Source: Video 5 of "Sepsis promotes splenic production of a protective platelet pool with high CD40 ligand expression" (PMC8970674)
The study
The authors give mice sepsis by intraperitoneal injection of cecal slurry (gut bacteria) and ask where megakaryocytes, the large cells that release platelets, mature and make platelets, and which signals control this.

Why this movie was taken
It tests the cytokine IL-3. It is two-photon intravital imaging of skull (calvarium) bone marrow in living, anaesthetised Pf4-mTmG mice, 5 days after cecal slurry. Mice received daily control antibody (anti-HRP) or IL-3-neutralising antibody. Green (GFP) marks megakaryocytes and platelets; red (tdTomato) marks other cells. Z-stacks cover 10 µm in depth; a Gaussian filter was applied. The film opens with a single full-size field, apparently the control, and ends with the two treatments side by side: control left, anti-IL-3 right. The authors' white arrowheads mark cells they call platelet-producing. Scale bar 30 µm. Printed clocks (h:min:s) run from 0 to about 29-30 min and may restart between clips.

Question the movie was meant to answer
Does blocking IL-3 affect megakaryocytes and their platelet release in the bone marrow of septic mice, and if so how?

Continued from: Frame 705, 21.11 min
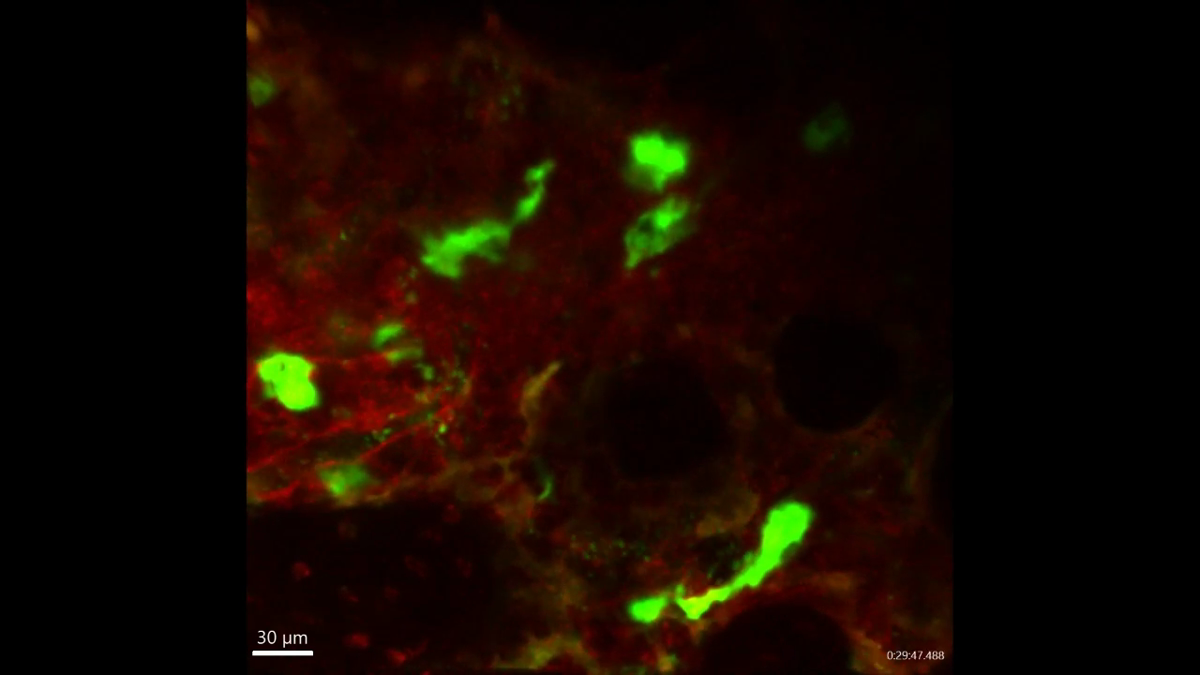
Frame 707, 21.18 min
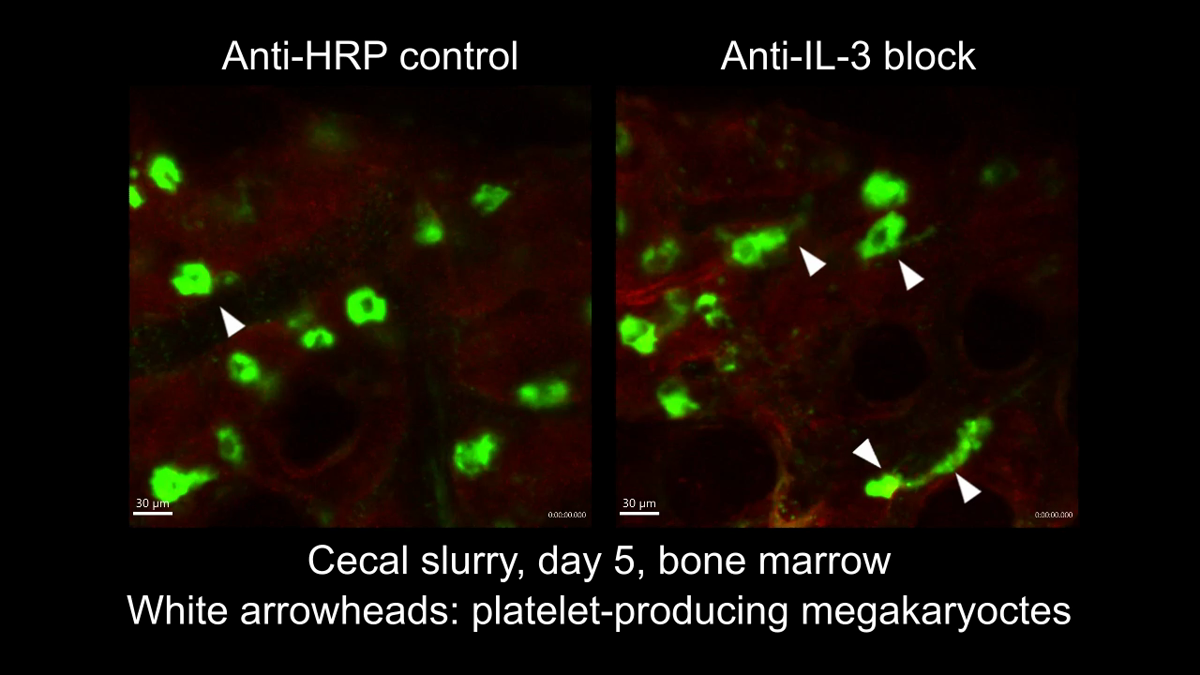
The labels place the quieter anti-HRP control marrow beside the anti-IL-3 field. Both recordings now restart at 0:00, so these are the same cells again rather than new behaviour or an independent test.

The authors mark one platelet-producing megakaryocyte in the control. It is the compact cell at the sinusoid's edge whose faint, looped extension, about 20 µm long, reaches along the lumen. The cell with the thick process is unmarked, in line with its stable shape. Under IL-3 blockade they place four arrowheads: two on cells with thin processes, and one each on the body and the segment of the long structure, perhaps counting two touching cells.

Both fields hold similar numbers of megakaryocytes, so the visible difference lies in how many extend processes rather than in cell supply. IL-3 could restrain marrow platelet release during sepsis, perhaps by keeping cells maturing or acting through other marrow cells, but one field per treatment cannot separate this from ordinary variation between marrow regions.

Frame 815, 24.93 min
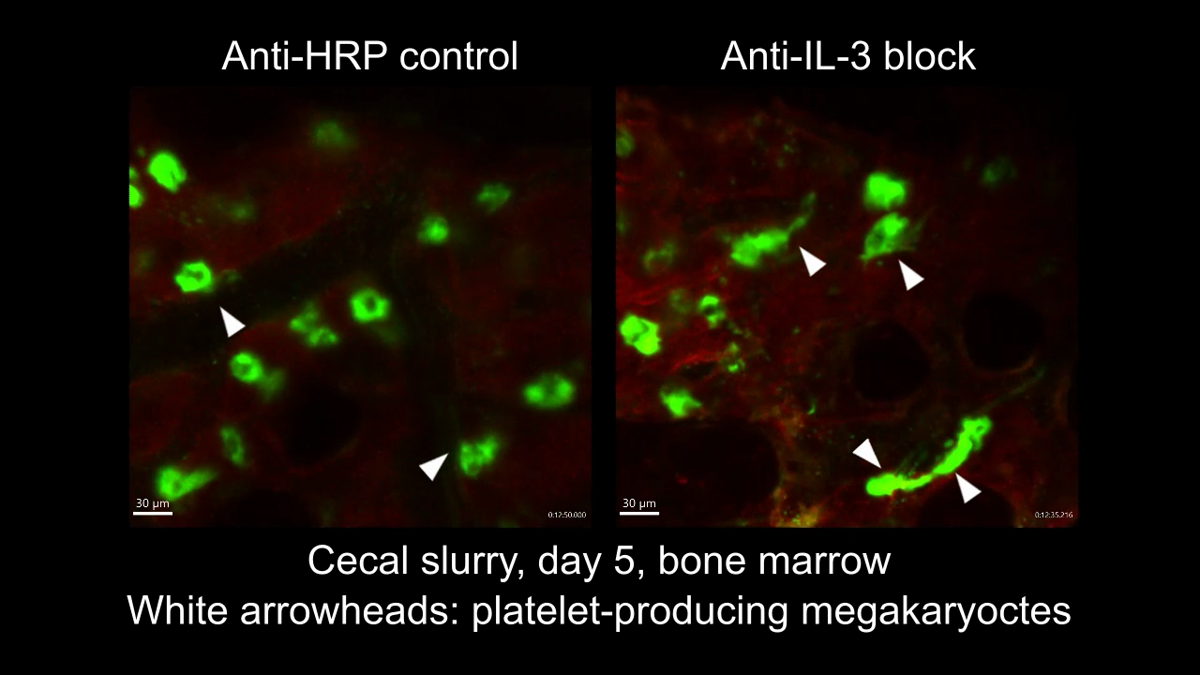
Control megakaryocytes also include cells entering platelet production: at 7:40 on the printed clock the authors mark a second one, the lobed cell beside the adjoining narrow channel. The mark follows the fine GFP strands that loop around its channel-facing side between about 4 and 6 minutes and then fade, the most proplatelet-like event in this field. The cell itself keeps its size and lobed outline to 12:50, with no thick shaft or separated fragment, while it and its neighbours dim together. The first marked cell keeps its faint, short extension at the sinusoid's edge without clear lengthening, like a paused or very slow proplatelet.

Under IL-3 blockade, the replay repeats the stronger remodelling: one process thickens, the ring-shaped cell's thin process swings, lengthens and becomes a fringe, and a bulb-ended strand grows from the long structure as its neck fills.

The control now has two marked cells, against four arrowheads under blockade, perhaps three cells if body and segment are one. The contrast is therefore smaller, and lies mostly in how far and how visibly cells extend; IL-3 restraining release remains a hypothesis.

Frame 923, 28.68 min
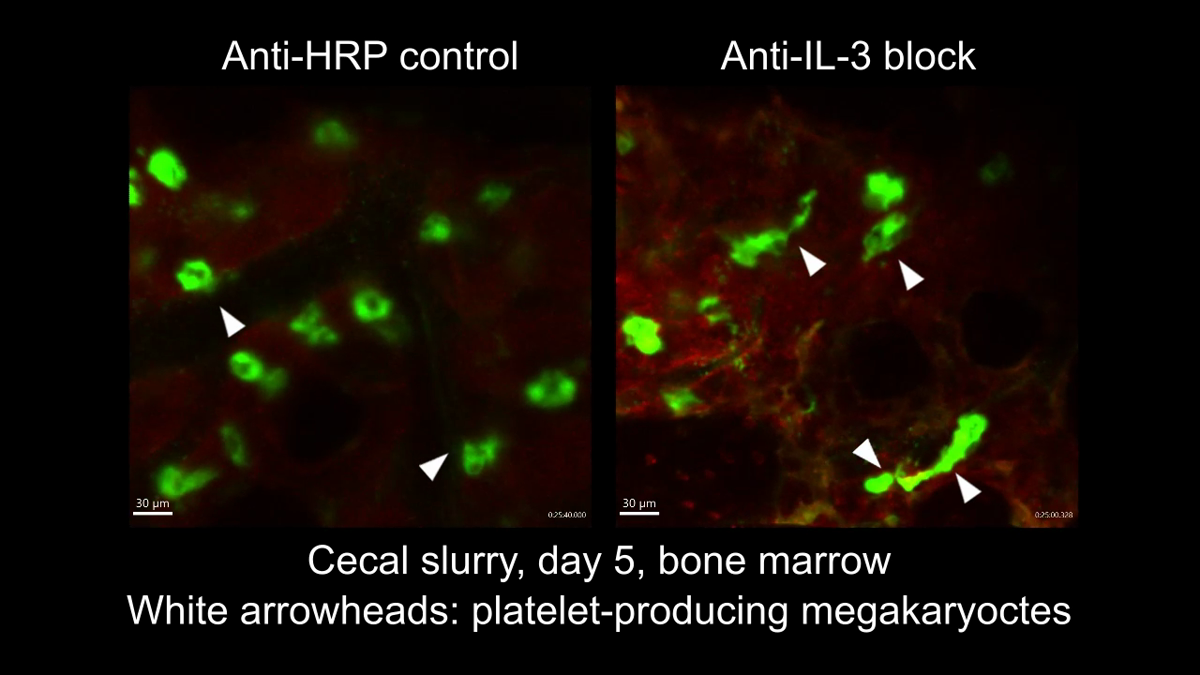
The replay sharpens the contrast: under IL-3 blockade the long structure sends pieces outward and begins to come apart, while neither marked control megakaryocyte visibly releases anything in this interval, to 25:40. The control cell by the narrow channel dims with its neighbours but keeps its size and shape, and its earlier fine strands do not return. The other's faint extension does not lengthen.

Under blockade, the notch at the edge of the compact body appears from about 14:20 and narrows to a cleft by 25:00. Such slow severing fits membrane thinning at a constriction, but two touching cells pulling apart would look alike. tdTomato signal rises within the segment's near end, beside the cleft rather than in it, and stays low in the compact body. That difference could mean two separate cells, or another cell overlapping the segment.

The rounded bud slides past the segment's far end and is gone by about 20:20. The elongated piece behind it stays joined to a fine strand until at least 20 minutes, then speeds up and vanishes near 23:30. A tethered, slowly moving piece fits a growing proplatelet better than one freely adrift in flow. The beaded process narrows at its base without detaching. This is still the same single recording per treatment, so IL-3 restraining release remains a hypothesis.

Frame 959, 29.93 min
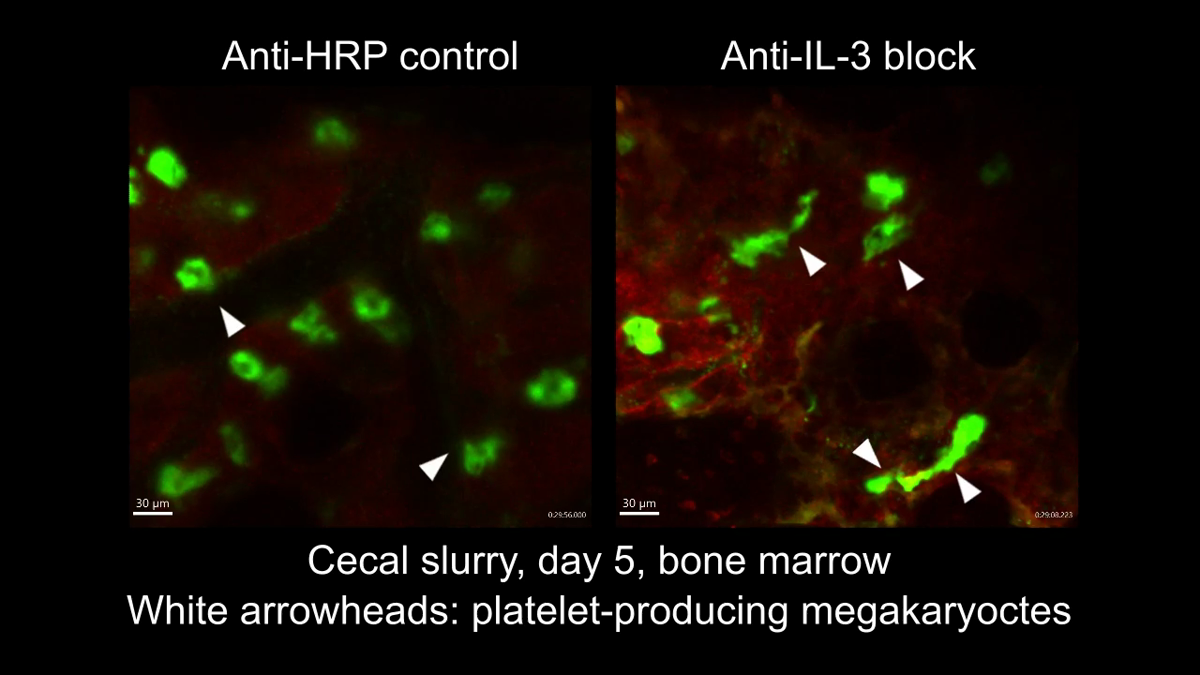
The megakaryocytes end in the quiet phase already described, with no new shaft or bulb-ended strand in either treatment by about 29-30 min on the printed clocks. Neither marked control cell lengthens or sheds. The curved GFP piece in the sinusoid at 26:36, larger than a platelet, and the specks that pass near 27:05 have no visible local source and probably came from upstream.

Under IL-3 blockade, the compact body of the long structure shrinks slightly and tapers toward the segment. The cleft between them stays narrow and some GFP still spans it, so the break is incomplete or two cells remain in contact. The beaded process keeps its length, like a paused proplatelet. Platelet-sized specks still line the small vessel.

Overall, septic marrow with IL-3 blocked shows more extended, remodelling megakaryocytes and a run of outward-moving pieces that were probably shed, against brief fine strands beside one control cell. That fits IL-3 restraining platelet release in the marrow, perhaps by holding megakaryocytes in a less mature state or favouring their departure to make platelets elsewhere. Both mechanisms are guesses, and an equal fit is no effect of IL-3 in marrow with ordinary variation between fields. Counts across several mice are needed.

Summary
Megakaryocytes store membrane, then push it into sinusoids as proplatelets or thicker protrusions, which blood flow fragments into platelets. Five days after cecal slurry, control megakaryocytes (0–8.75 min) mostly stayed compact and in place for a printed half hour. A thick process on one cell kept its length and taper, a looped extension on another did not grow, and fine strands looped briefly beside a third (about 4–6 min on the printed clock). I saw no clear shedding, though a 15–20 µm GFP-positive piece passed through the sinusoid at 26:36 without a visible local source.

Under IL-3 blockade (12.15–21.11 min), several megakaryocytes bore processes from the start. Beside a roughly 110 µm structure, either one cell or two touching cells, a bulb-ended strand lengthened at about 9 µm per minute to some 75 µm by 8:45, then vanished. A rounded bud and an elongated, tethered piece later moved the same way and were gone by about 20:20 and 23:30. A narrow cleft opened at the body's edge. Another cell's process swung and lengthened before shortening, and one became beaded without lengthening. Focal shifts make shedding probable, not proven. The side-by-side section (from 21.18 min) replays both recordings, with two marked control sites and four under blockade.

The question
Partly answered. Megakaryocytes remain about as numerous under blockade, and processes still form or remodel (12.15–19.65 min), so IL-3 neutralisation did not visibly abolish platelet production in this marrow. The blocked field looks more active: four arrowheads, perhaps three cells, against two in control (21.18–29.93 min), with outward-moving pieces against brief strands. This could mean IL-3 restrains marrow release, but it equally allows no real effect, because there is one field per treatment, regions differ and focus shifts. The paper's other marrow film supports caution: near its end the authors mark three sites in septic marrow without antibody and two after saline, so fields vary over this same range. In its spleen film the marks run the other way, four in control against one under blockade, which is gone by the end, so any need for IL-3 may be greater in spleen. Counts across mice, with confirmed neutralisation, are needed.

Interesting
Three bulb-ended pieces travel the same path away from one compact body under blockade (13–19.5 min). They could be successive proplatelets drawn along flow. Confidence is high in their movement and shared direction, moderate on origin, low on final release. Labelling plasma and endothelium, with thicker, faster stacks, would show whether they detach or leave the slice.

tdTomato signal rises in the segment's near end, beside the cleft, but not in the cleft or the compact body (by 25:00 printed clock; 19.65 min). Body and segment may be two different cells, or another cell may overlap the segment. Confidence is high in the difference, low in the cause, since a focal shift could bring in unrelated cells. Multicolour lineage labelling, or neutrophil and macrophage labels, would test it.

Control megakaryocytes are not inactive: fine strands loop beside the lobed cell and fade within minutes (about 1.2–2 min). They could be its own proplatelets or strands passing along the vessel. Confidence is high that they exist, low on origin. Deeper stacks over hours could show how often such brief events occur in each treatment.

